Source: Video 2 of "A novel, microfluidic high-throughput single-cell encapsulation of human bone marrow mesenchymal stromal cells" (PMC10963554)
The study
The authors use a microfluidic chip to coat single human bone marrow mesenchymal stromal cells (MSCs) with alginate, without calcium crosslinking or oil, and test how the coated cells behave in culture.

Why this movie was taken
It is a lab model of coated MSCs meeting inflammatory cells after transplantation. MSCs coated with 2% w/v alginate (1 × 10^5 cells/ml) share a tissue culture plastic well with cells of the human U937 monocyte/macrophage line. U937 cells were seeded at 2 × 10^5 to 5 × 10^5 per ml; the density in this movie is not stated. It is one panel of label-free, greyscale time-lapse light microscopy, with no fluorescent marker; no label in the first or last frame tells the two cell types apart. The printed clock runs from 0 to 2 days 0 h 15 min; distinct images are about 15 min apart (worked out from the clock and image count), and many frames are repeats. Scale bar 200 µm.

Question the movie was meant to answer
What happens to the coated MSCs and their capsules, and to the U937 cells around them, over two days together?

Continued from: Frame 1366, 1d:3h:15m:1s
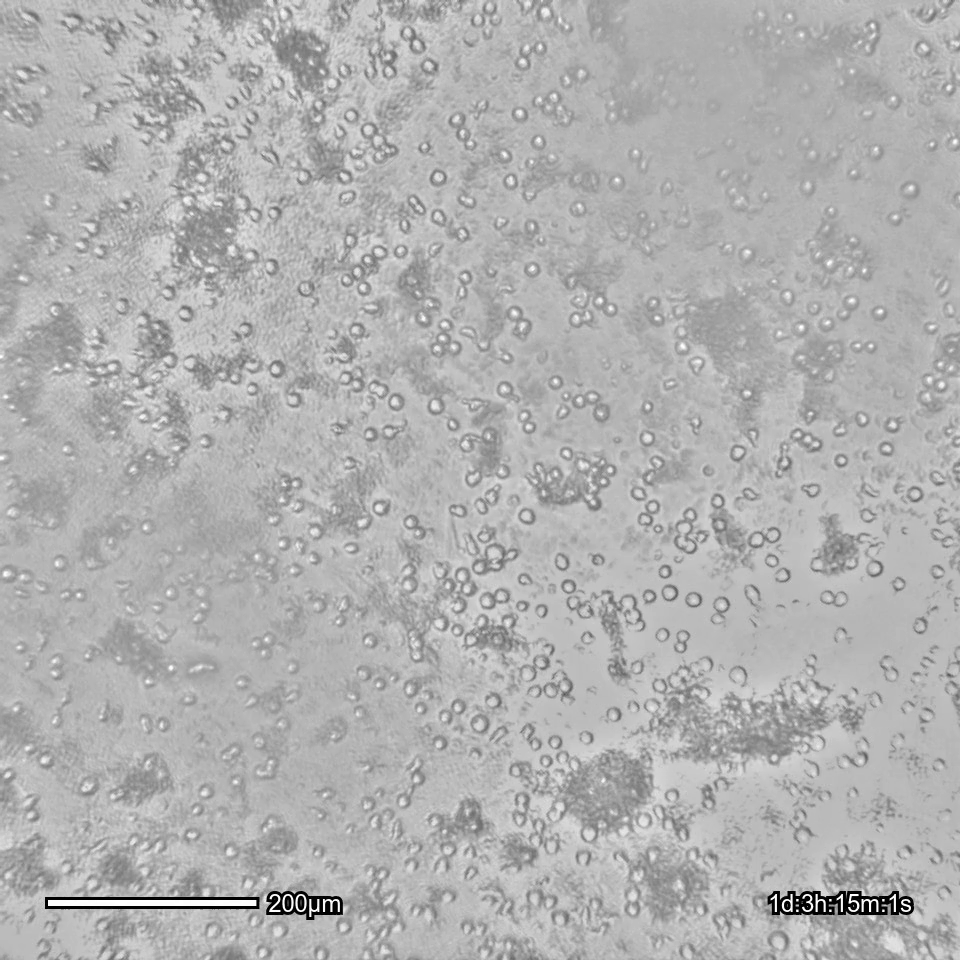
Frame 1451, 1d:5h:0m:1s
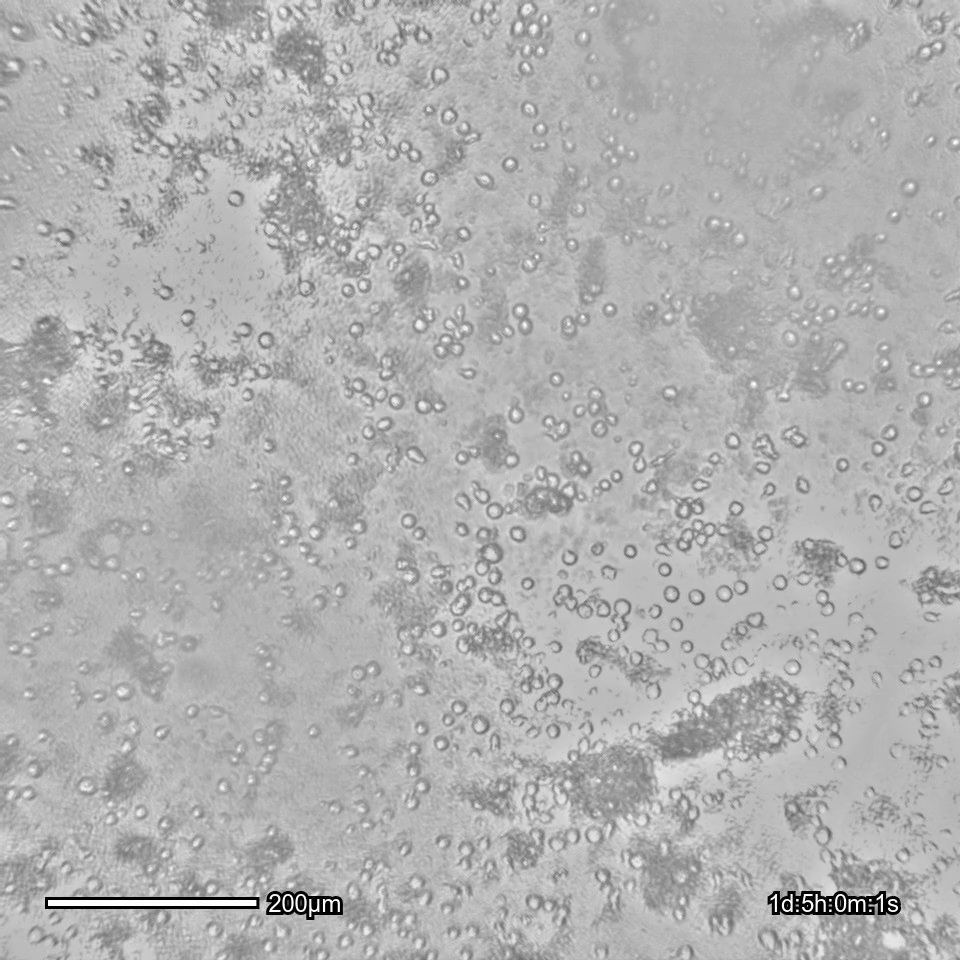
The granular film tears and retracts on a second front, as a cohesive sheet under tension would. In the upper left nothing is open at 28.25 hours, a gap is there at 28.5 hours, and by 29 hours roughly 150–200 µm of plastic is clear; grains thicken along the new borders and the mass there shifts about 75–90 µm toward the film on its right. A few round cells and rod-like grains about 5 µm long stay in the bared area, so the film probably slid past or peeled around them. Contraction by MSCs hidden in the film is a plausible source of tension: MSC sheets freed from their support shrink spontaneously (PMC8046983), and the study's other time-lapse opens a gap without any grains. Medium flow could also lift a weakly attached biofilm or alginate–DNA layer.

The lower-right bar loosens by 27.75 hours, exposing many round cells within it, then condenses from the end nearest the large clump, tilts and bridges to it again by 28.5 hours. That reversibility suggests a deformable matrix, perhaps pulled by trapped U937 cells, and the large clump barely grows. Many U937-sized cells remain round and intact, without visible clearance; MSCs and coats are still unidentifiable.

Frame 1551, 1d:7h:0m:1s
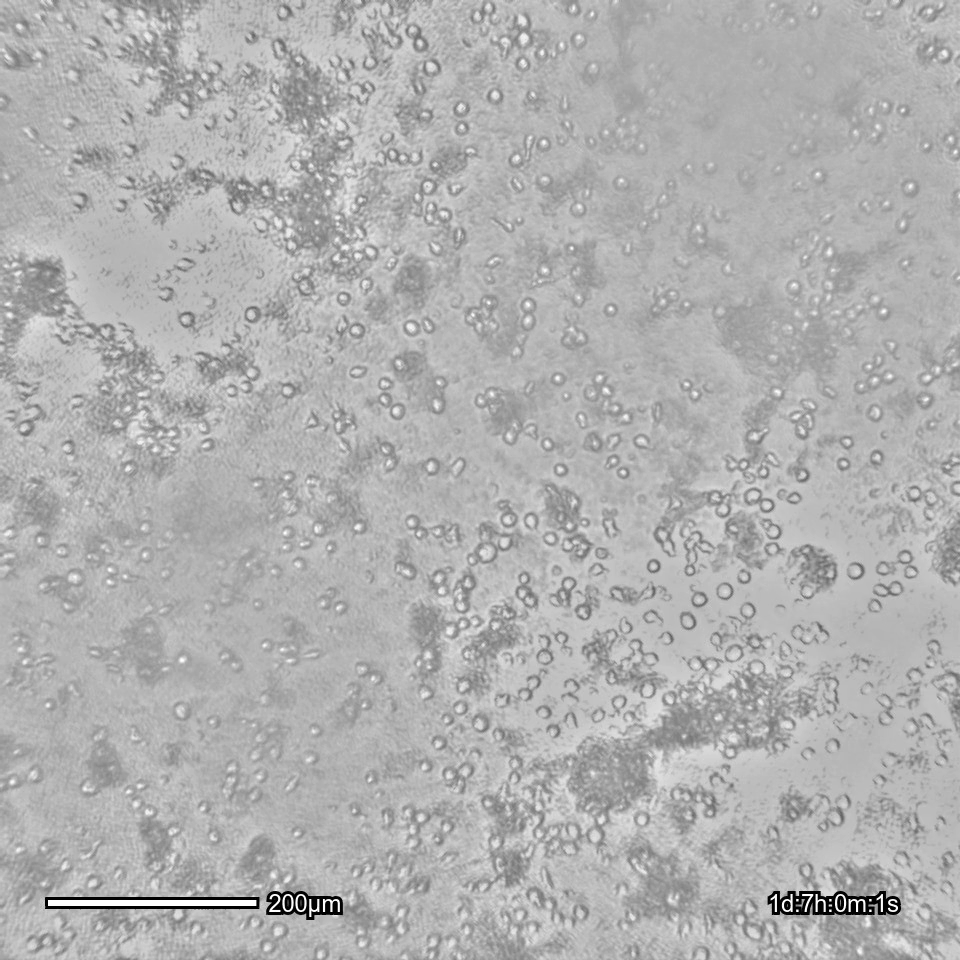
The torn film stays under mechanical strain rather than simply healing. Its upper border in the upper left, a curved hook at 29 hours, straightens by 29.5 hours into a thick strand running to the clump on its right, then kinks and shortens by 31 hours. Around 30.25 hours a ragged strip of grains, with what look like cells, hangs in the bared area, then drifts toward the clump at the left. Between 30.5 and 31 hours that clump jumps about 55 µm toward where the strip had been, probably pulled through a sticky matrix, though medium flow could push it.

The bared plastic keeps its scattered short, curved grains without obvious filling over two hours. This weakens the case for fast microbial growth there, but not for slow growth or an attached, less active remnant.

In the lower right, the bar frays again while staying joined to the large clump, which hardly grows. Many U937-sized cells remain round and intact, without visible clearance; MSCs and coats stay unidentifiable.

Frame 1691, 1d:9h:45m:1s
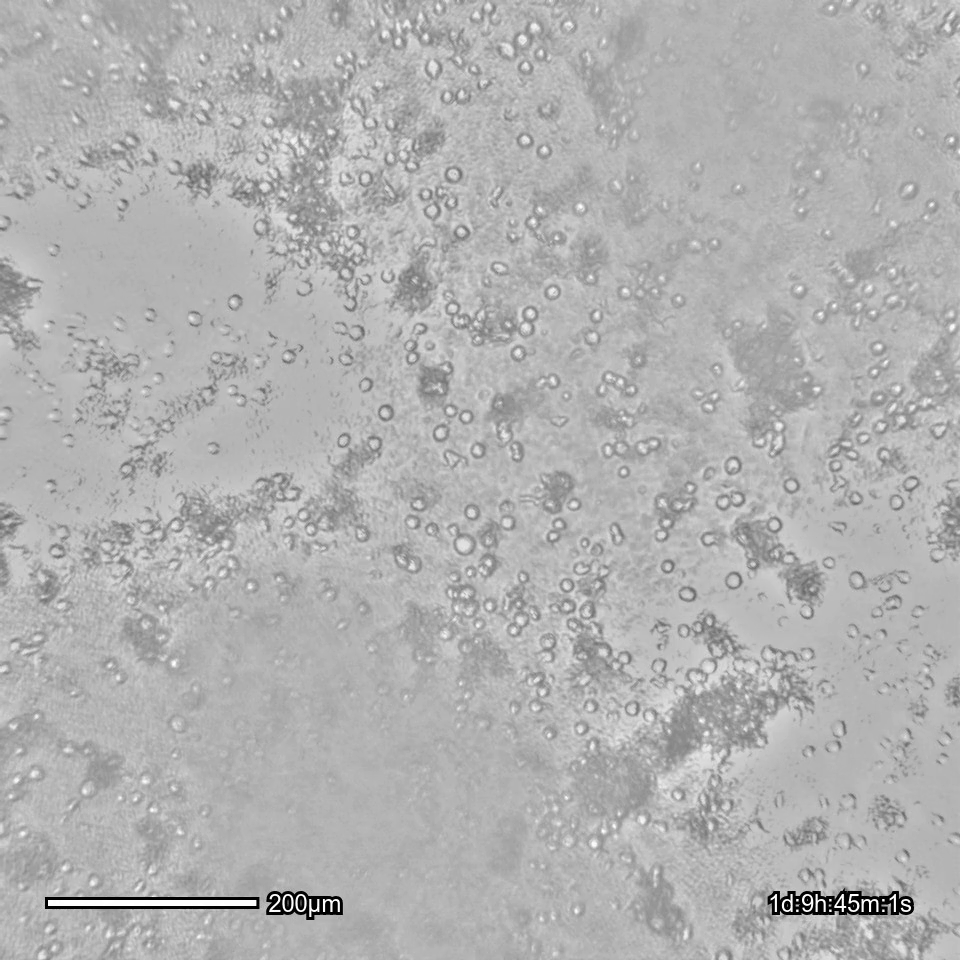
The granular film gives way again and retracts abruptly, opening the bared patch from roughly 200 µm to about 300–350 µm across. Nearly all of this happens between 32.5 and 32.75 hours: the lower border moves about 100 µm away, the right border also withdraws, and the left-hand clump stays at the edge. Opening on several sides favours release of stored tension over one-way medium flow. Ragged patches of grains and round cells remain on the newly bared plastic, so adhesion there apparently outlasted the film's cohesion. Many of the rod-like grains scattered over the older bared plastic disappear around the same step, however, so the retracting film or moving medium probably carried those off; this loss is not evidence of phagocytosis.

The film below the new border blurs in the same step, as do the large clump and nearby cells, while the adjoining bar stays sharp. A sheet pushed from one side probably buckled or lifted out of focus there, so the loss of visible cells is not evidence of death or clearance.

Many U937-sized cells remain round. One cell of about 20 µm near the centre, possibly a coated MSC, stays round and unspread, but its coat is not visible.

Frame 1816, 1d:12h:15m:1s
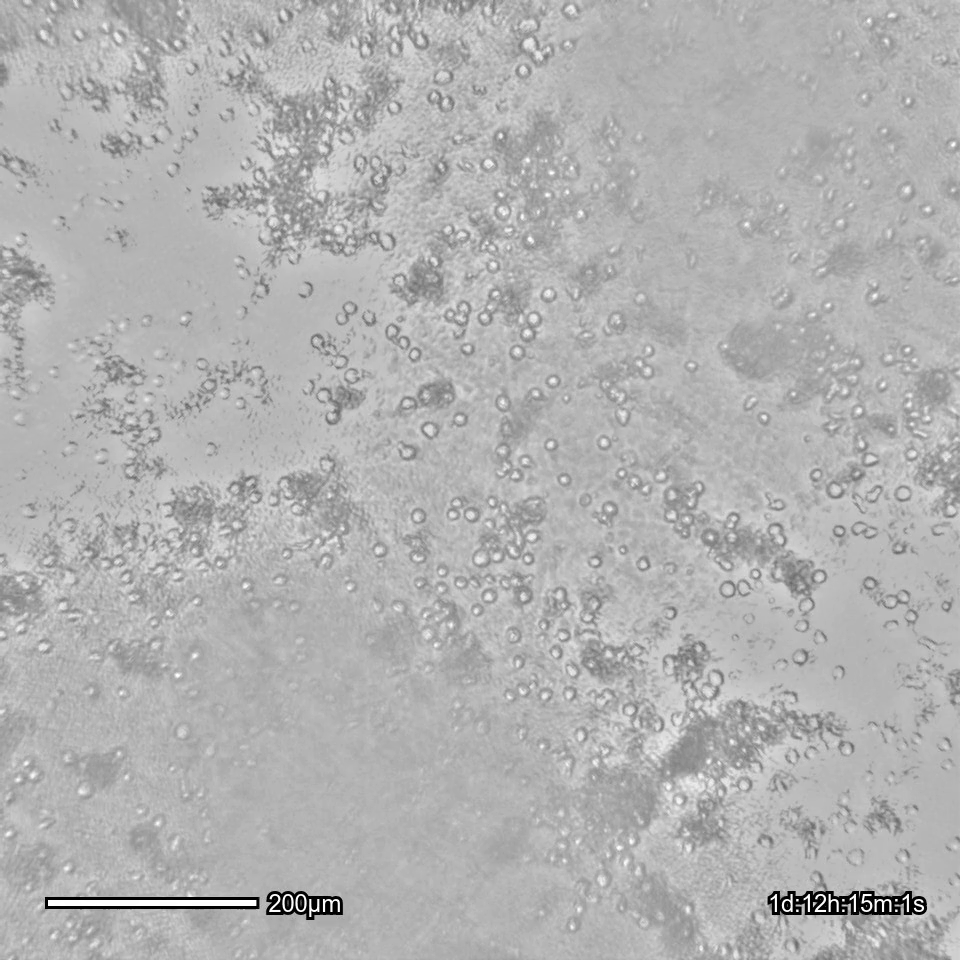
The film keeps failing in separate abrupt steps, as expected for a sheet under tension held by patchy adhesion. Near the right edge, between 34.5 and 35 hours, the border clump jumps about 50 µm back toward the film while neighbouring grains and cells collapse into a ragged band. The upper-left bare patch holds its upper border until about 35.75 hours, then loses it by 36.25 hours, opening roughly 100 µm farther. The film there breaks into granular islands, and a strand juts from the mass to its right, suggesting local rupture.

Between the two openings, a pair of neighbouring clumps joins by about 35 hours and then links to nearby cells as an oblique strand about 150 µm long. Trapped U937 cells may pull on the matrix, but passive recoil or flow could also gather it.

Round U937-sized cells and residual grains remain on bared plastic without obvious rapid regrowth, so retraction is not clearance. Neither MSCs nor their coats can be identified.

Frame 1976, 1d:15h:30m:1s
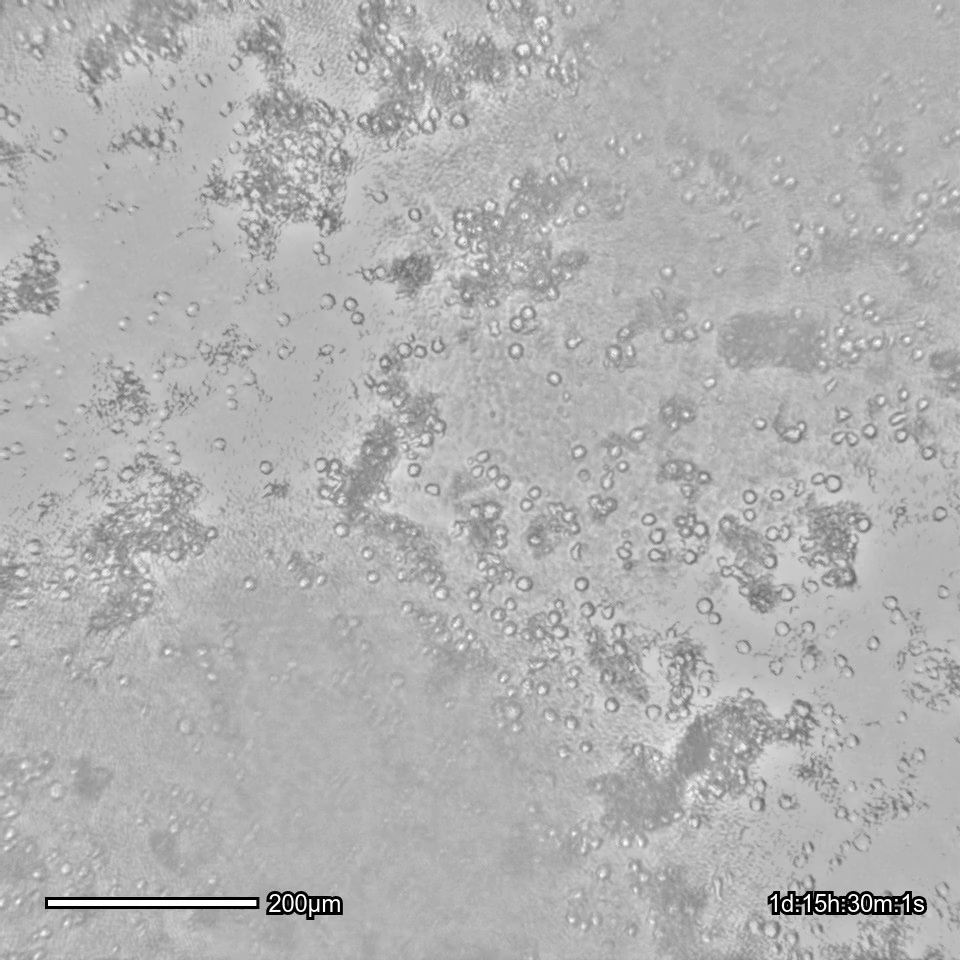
The film is now being hauled into fewer, denser masses rather than only tearing. At the right-hand opening, its border clump travels about 100 µm inward between 37.75 and 39 hours, still advancing at each step. This gradual retraction suggests a viscous matrix creeping under tension between abrupt ruptures, as expected for biofilms, which are both elastic and viscous (PMC7555405). The oblique strand beside it breaks up by 39.5 hours into shorter clumps.

At the upper-left opening, the lower border gathers into a thick strand by 36.75 hours, then breaks apart; part piles up at the left with many round cells in it. Farther right, granular material forms a band about 150 µm long by 39 hours, which swings to a different slant within 30 minutes. Such speed fits matrix displacement, not growth. Trapped U937 cells may contribute pull, though recoil or flow could suffice.

Bared plastic keeps round cells and sparse grains without obvious regrowth. Many U937-sized cells look intact, with no visible clearance; MSCs and coats remain unidentifiable.

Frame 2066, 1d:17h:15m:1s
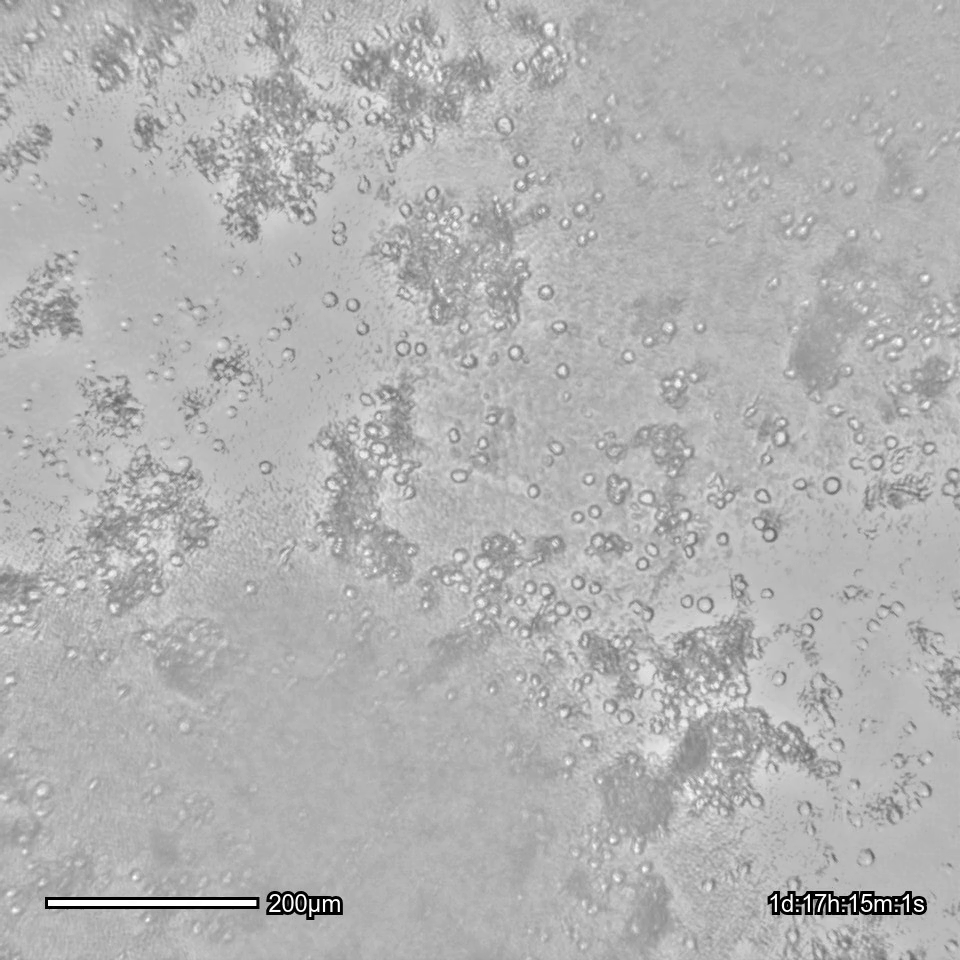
The granular matrix is behaving like a soft, cohesive material that is pulled back and forth. The slanted band between the two openings splits by 15.75 hours on day two. Its lower part swings nearly flat against the film by 16 hours, and both parts rejoin as an upright mass by 17.25 hours. One-way recoil or flow alone would not be expected to produce such reversals. Competing tensions, perhaps including pull from trapped U937 cells or from MSCs in the film, or fluctuating flow fit better.

At the right-hand opening, the border clumps join, then travel roughly 100–150 µm inward to pile against the lower-right mass. The defocused oblong clump in the upper right turns steeply between 16.5 and 17 hours while staying intact, showing internal cohesion.

On the left-hand bared plastic, scattered grains gather into small tufts without obvious regrowth, and round cells persist. Clearance, MSCs and coats remain unresolved.

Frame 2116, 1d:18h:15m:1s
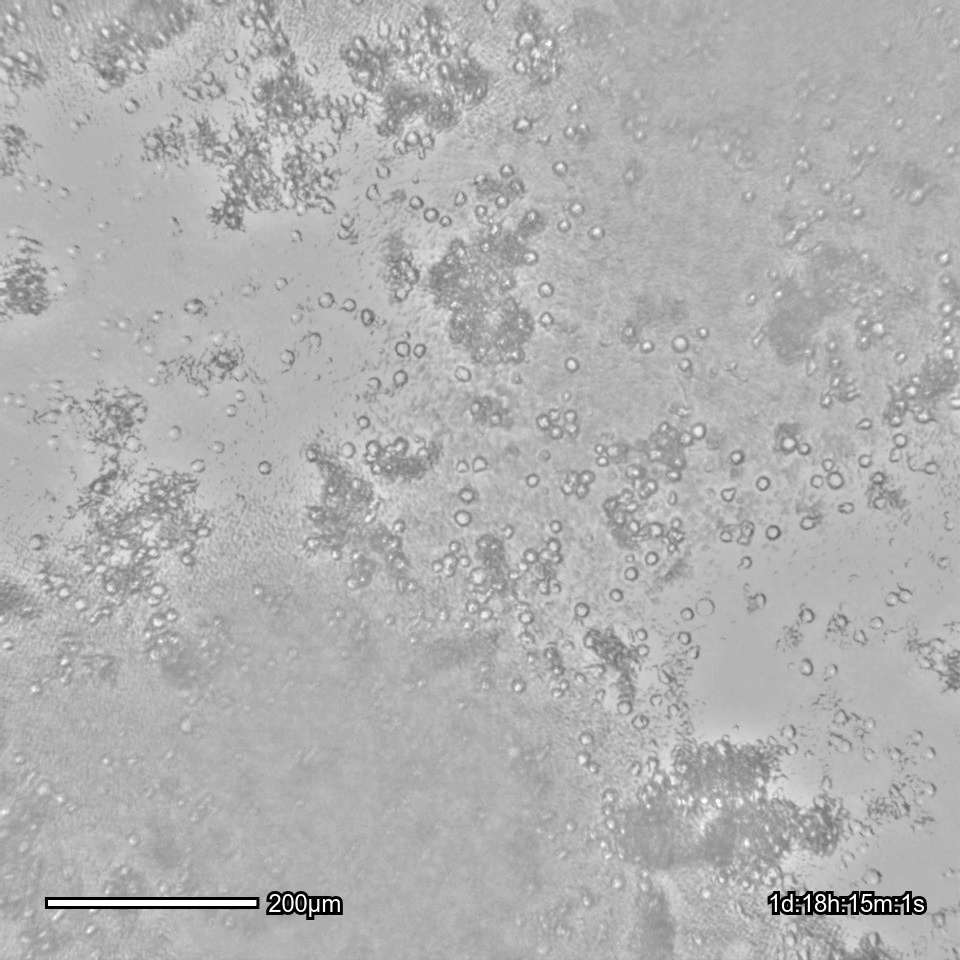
The matrix is now creeping as a viscous sheet as well as flipping back and forth. In the lower right its border retreats about 25–30 µm every 15 minutes, roughly 100 µm in all. The upper lobe presses onto the large mass below and the whole assembly moves the same way, so sustained pull or steady flow fits better here than fluctuating flow. A thin fringe of grains trails along the side, and the newly opened plastic is nearly bare, so most material and cells there were carried off, not cleared by phagocytes.

The upright central mass splits again by 17.5 hours on day two, and its upper part turns nearly flat, showing weak cohesion there.

Two round cells beside the opening hold their places as the border recedes, so they probably grip the plastic. The larger, about 17 µm, fades from a bright-centred cell to a thin, pale ring while its neighbour stays crisp, suggesting lysis or flattening. It could be a U937 cell or an MSC; no coat is visible.

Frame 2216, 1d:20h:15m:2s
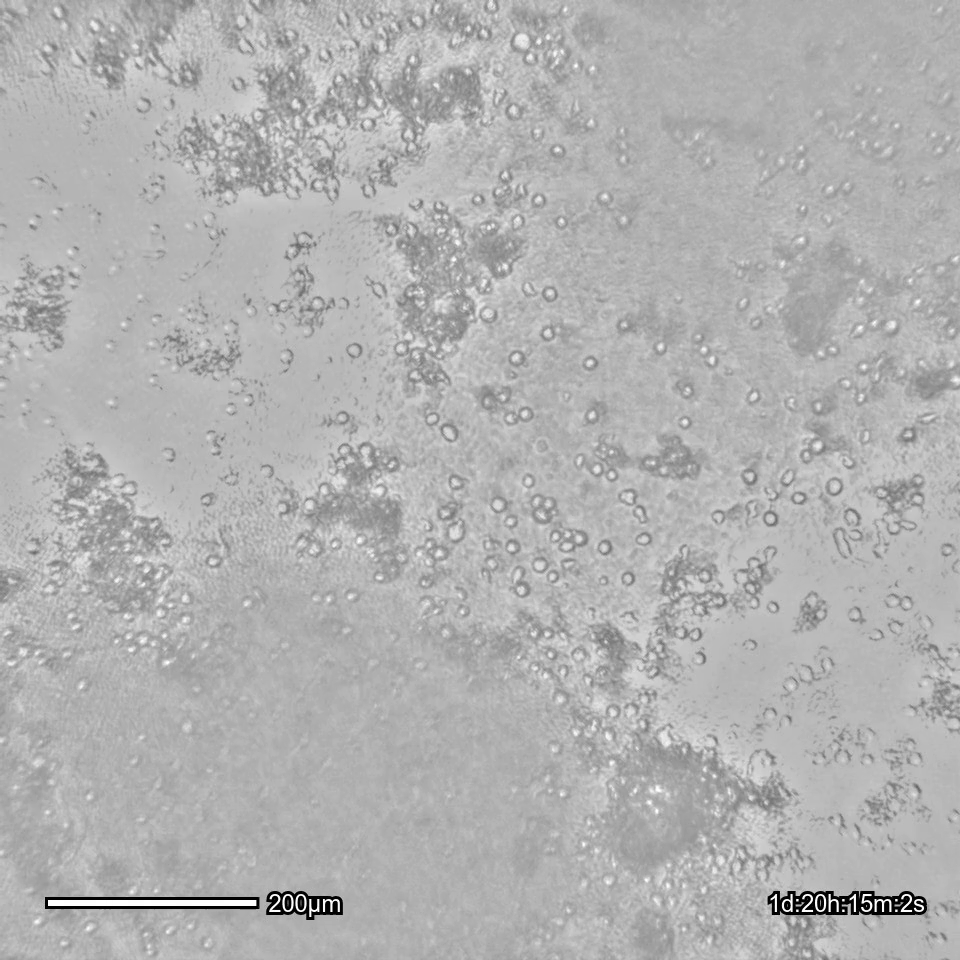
The cohesive matrix is rounding up while small grain-and-cell fragments move independently over bared plastic. In the lower right, the two lobes fuse within 15 minutes and by 19 hours on day two form one rounded clump with a short tail, then nearly stop. Fusion and rounding fit a viscous, adhesive material reducing its exposed edge, perhaps helped by trapped cells; the stall shows that the earlier creep was temporary, not sustained pull.

At the left-hand opening, a fragment beside the central mass travels about 90 µm out over bare plastic, loosening into a string of cells and grains, while a nearby granular patch hardly moves. Motile U937 cells could be carrying the fragment, but an unseen matrix thread, or flow acting on a less well-anchored piece, would also move one and not the other.

Round cells and a small clump now occupy the right-hand opening. A few smooth, elongated outlines about 25–35 µm long appear beside it, possibly spreading MSCs or polarised U937 cells. Coats and clearance remain unresolved.

